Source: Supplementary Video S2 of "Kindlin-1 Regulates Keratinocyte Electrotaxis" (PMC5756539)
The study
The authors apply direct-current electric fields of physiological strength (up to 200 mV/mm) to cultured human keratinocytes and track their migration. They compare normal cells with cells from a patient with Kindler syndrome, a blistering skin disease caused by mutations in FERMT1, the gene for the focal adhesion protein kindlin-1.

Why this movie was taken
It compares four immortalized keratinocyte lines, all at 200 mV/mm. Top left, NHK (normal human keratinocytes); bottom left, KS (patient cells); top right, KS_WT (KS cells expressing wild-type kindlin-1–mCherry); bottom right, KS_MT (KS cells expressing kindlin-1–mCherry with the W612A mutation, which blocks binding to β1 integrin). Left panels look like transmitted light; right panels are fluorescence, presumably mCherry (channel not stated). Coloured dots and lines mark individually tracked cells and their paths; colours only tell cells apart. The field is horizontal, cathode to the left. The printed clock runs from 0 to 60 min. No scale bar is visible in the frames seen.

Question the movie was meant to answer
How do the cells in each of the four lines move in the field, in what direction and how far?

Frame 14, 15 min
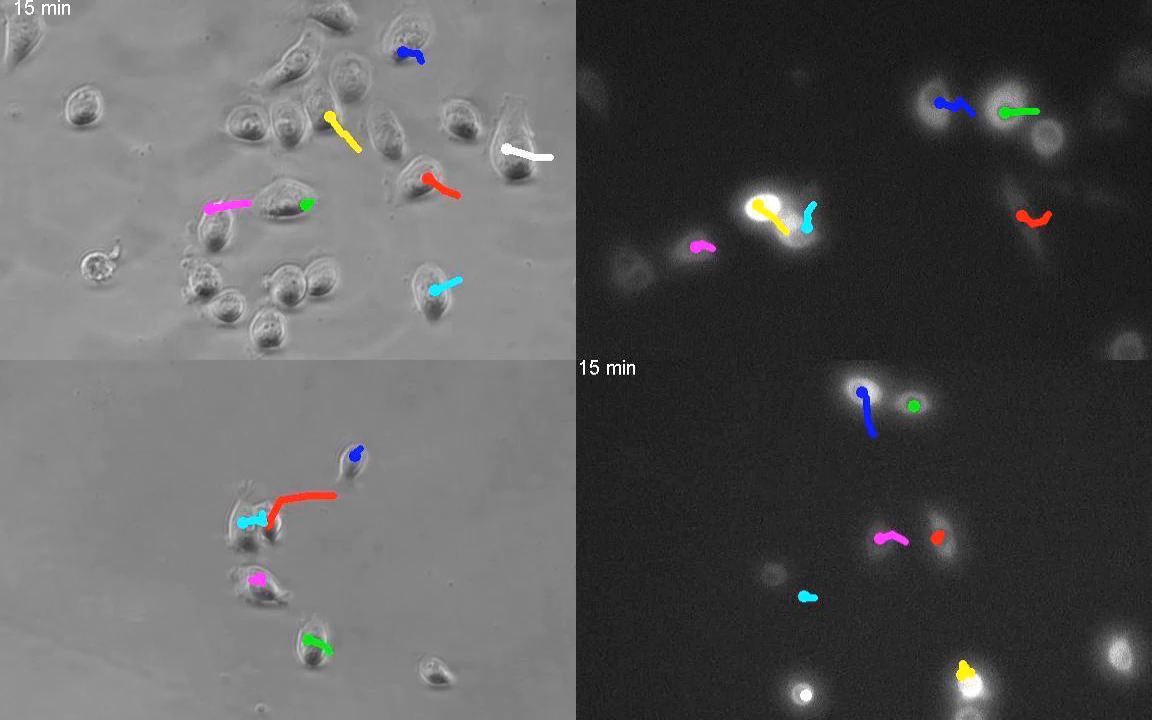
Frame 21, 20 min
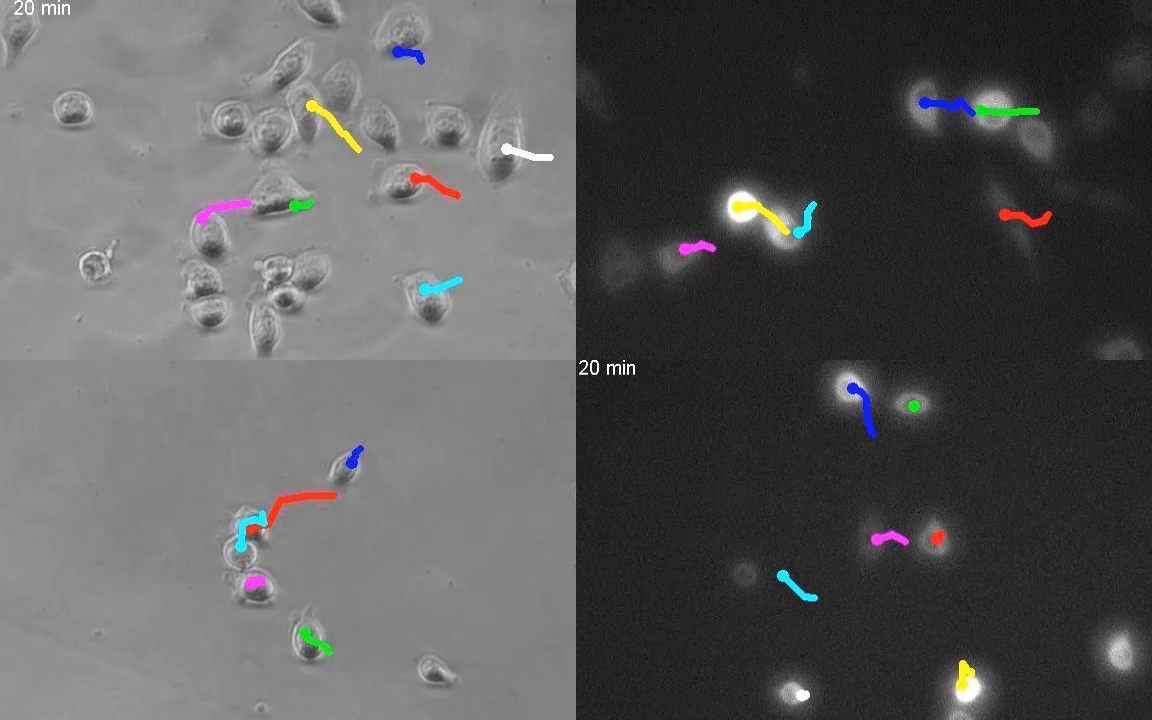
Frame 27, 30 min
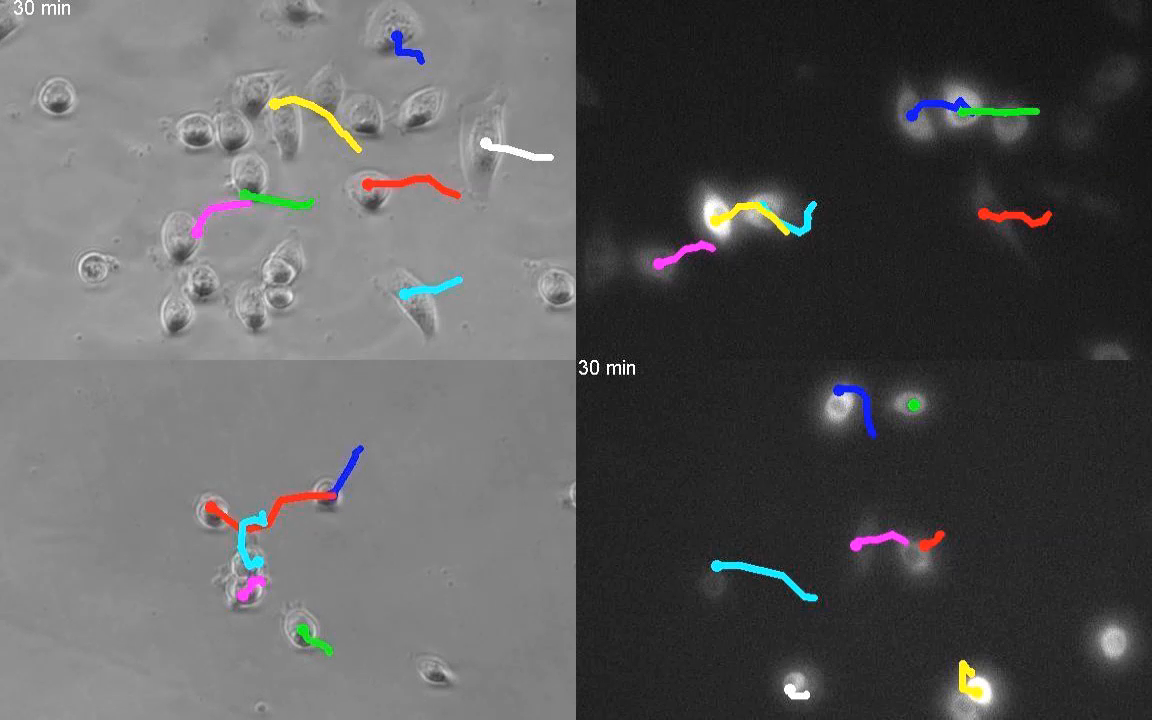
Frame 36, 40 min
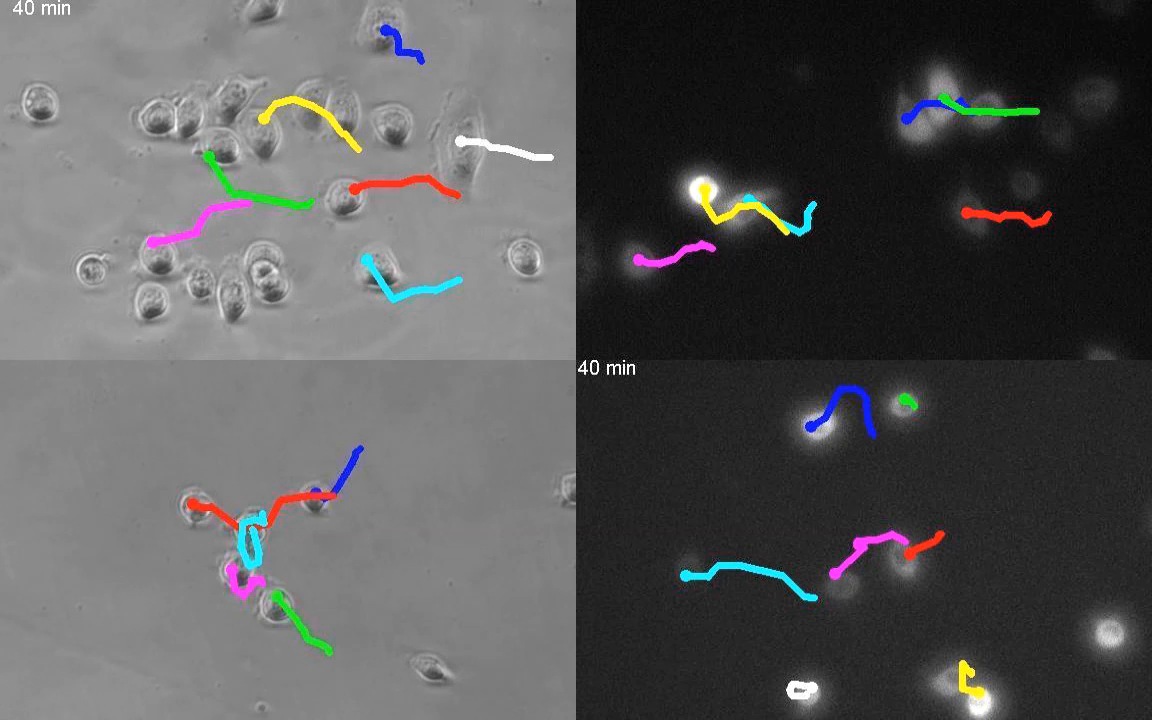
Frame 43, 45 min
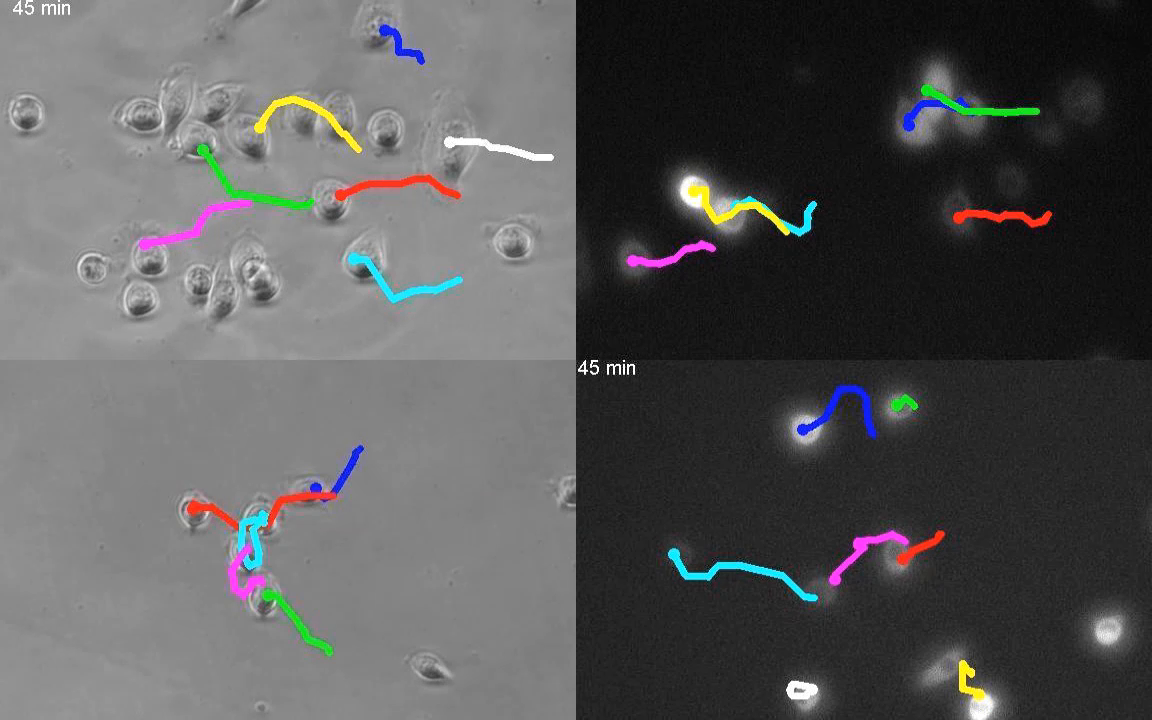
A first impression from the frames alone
Mutant cells seem to reuse the ground left by the cell ahead, without touching it. The dim runner leaves its start obliquely at about 15-20 min. The next cell anodal of it curves down to reach that vacated start at about 50 min, then bends along nearly the same course as the runner's early path. The most anodal of the three stays put until its neighbour moves off, then moves through that neighbour's old position. The lag of roughly 30 min with no visible contact argues for something left on the substrate rather than pulling through junctions. In other work keratinocytes deposit laminin-332 and leave migration tracks. Here it is a guess that a matrix trail guides cells whose kindlin-1 cannot bind beta1 integrin, perhaps through other receptors. If so, part of the apparent cathodal steering in this line is path following. Cells that all drift cathodally can overlap paths by chance, but the shared bend is harder to explain that way.

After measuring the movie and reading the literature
One mutant cell crosses a neighbour's earlier path
In one panel of the movie, one mutant skin cell spends its last ten minutes on ground that another cell crossed about 40 minutes earlier, but reshuffling the cell's own steps gives such overlap often and the third cell does not retrace its neighbour, so the movie gives no good evidence that a trail guides these cells.

The tests that would settle the idea (laminin stain, integrin block, single-cell density) cannot be run on this movie, and the test that can be run, path overlap against shuffled paths, mostly comes out against it.

Kindlin-1 connects integrins to the migration machinery; KS_MT cells carry a form that cannot bind beta1 integrin. The first reader suggested that these cells follow ground left by the cell ahead. I tracked the three middle cells from their fluorescence.

One of two claimed followers shows it. At 50, 55 and 60 min the middle cell lies 2-5 px from where the runner was about 40 min earlier, and the two were never nearer than 102 px. Cells are roughly 21-43 px wide, so the overlap is real, though it rests on three time points. The most anodal cell does not do it: it runs beside its neighbour's old path, 13-21 px off from 25 min on, and the two appear to touch at the start.

Does the overlap need a trail? Shuffling the middle cell's own steps reproduces it in 35% of runs, shuffling blocks of steps in 58%, and rotating step residuals in 13-21%; if any of the six ordered pairs may count, 39%. Some measurements point the other way: randomly flipping vertical steps gives 1.3%, a bootstrap 6.7%, a mirrored path no overlap, and overlap pooled over both tracking movies is raised in one null (p 0.02) but not the other (0.12). The test finds a simulated eight-point follower in nearly every run but usually misses a three-point one, so brief following is not excluded.

The wider claim, that trails supply part of this line's cathodal steering, fails on amount in this field: the middle cell had made 110 of its 150 px of cathodal displacement by the time it met the runner's path. The two panels with excess overlap are KS_WT and KS, and one normal pair overlaps strongly, so nothing is specific to the mutant. No mCherry trail is seen, but laminin would not show in that channel.

The source paper prints these crossing tracks in Figure 2e without comment in the text I read; Figure 3 shows protrusions, not tracks. The nearest known result is laminin-332 left on keratinocyte trails (PMC3341393); footprint-guided MDCK cells and leader-follower trails in breast cancer cells are also published.

Best reading, an inference: chance crossing of cathode-drifting cells, about 80%.

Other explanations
1) A matrix or membrane trail guides B (about 10%). For: B-A overlap without visible contact; keratinocytes leave laminin-332 trails. Against: C does not retrace B; B made 110 of its 150 px cathodal displacement by the time it met A's path, so a trail could not explain most of its drift. mCherry along A's vacated path is 38.7-39.6 against 36.2-40.7 beside it, but mCherry would not show laminin, so this is weak.
2) Contact or pushing between B and C (about 5%). For: merged signals at 0 min, near at 30-35 min. Against: does not explain B->A.
3) Drift, flow or a fixed surface feature (about 5%). Against common drift: A-B same-time step correlation 0.04 in x, -0.40 in y. But A-C correlate 0.56 and 0.51, and an untracked bright cell moves 34 px upward, so local flow is not fully excluded. A scratch, or unlabelled cells, cannot be seen without transmitted light.
4) Overlay artefact: rejected for B->A, since centroids reproduce it.

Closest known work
Nearest: PMC3341393 (opened, passages): migrating normal keratinocytes leave laminin-332 on their trails; deposited matrix suppressed keratinocyte migration compared with purified laminin. Same: keratinocyte trail. Differs: no field, no kindlin mutant; no follower cell in the passages read.
PMC9091308 (opened, passages): MCF10CA cells leave hyaluronan/vesicle trails that followers use. Same: leader and follower. Differs: breast cancer cells, no field in the passages read.
PMC8257581 (opened, passages): MDCK footprints of fibronectin and laminin steer later motion. Differs: micropatterns, different epithelium, no field in the passages read.
PMC10349865 (not opened): electrotaxis of co-cultured keratinocytes and fibroblasts.
Seven searches found no paper on trail following by kindlin-1 mutant keratinocytes. What would be new is only that combination, which this movie does not establish.

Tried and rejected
Overlay drawn wrongly: rejected for B->A (centroids agree). Visible mCherry trail: none seen. C retracing B: 0 points within 6 px; at 14-22 px tolerance p is 0.35-0.93. Mutant-specific excess: none; a normal pair at 100 mV/mm, cyan->blue, has 8 lagged points, uncorrected p 0.00-0.01, which goes against pure chance in general but also against mutant specificity. Common drift: A-B uncorrelated in x, but A-C correlated. First colour-based track extraction failed where lines overlap; the replacement is approximate and gives KS_MT 1 point where centroids give 3, so KS_MT conclusions rest on centroids. P values are not corrected for multiple panels and pairs, except the six-pair test in a check.

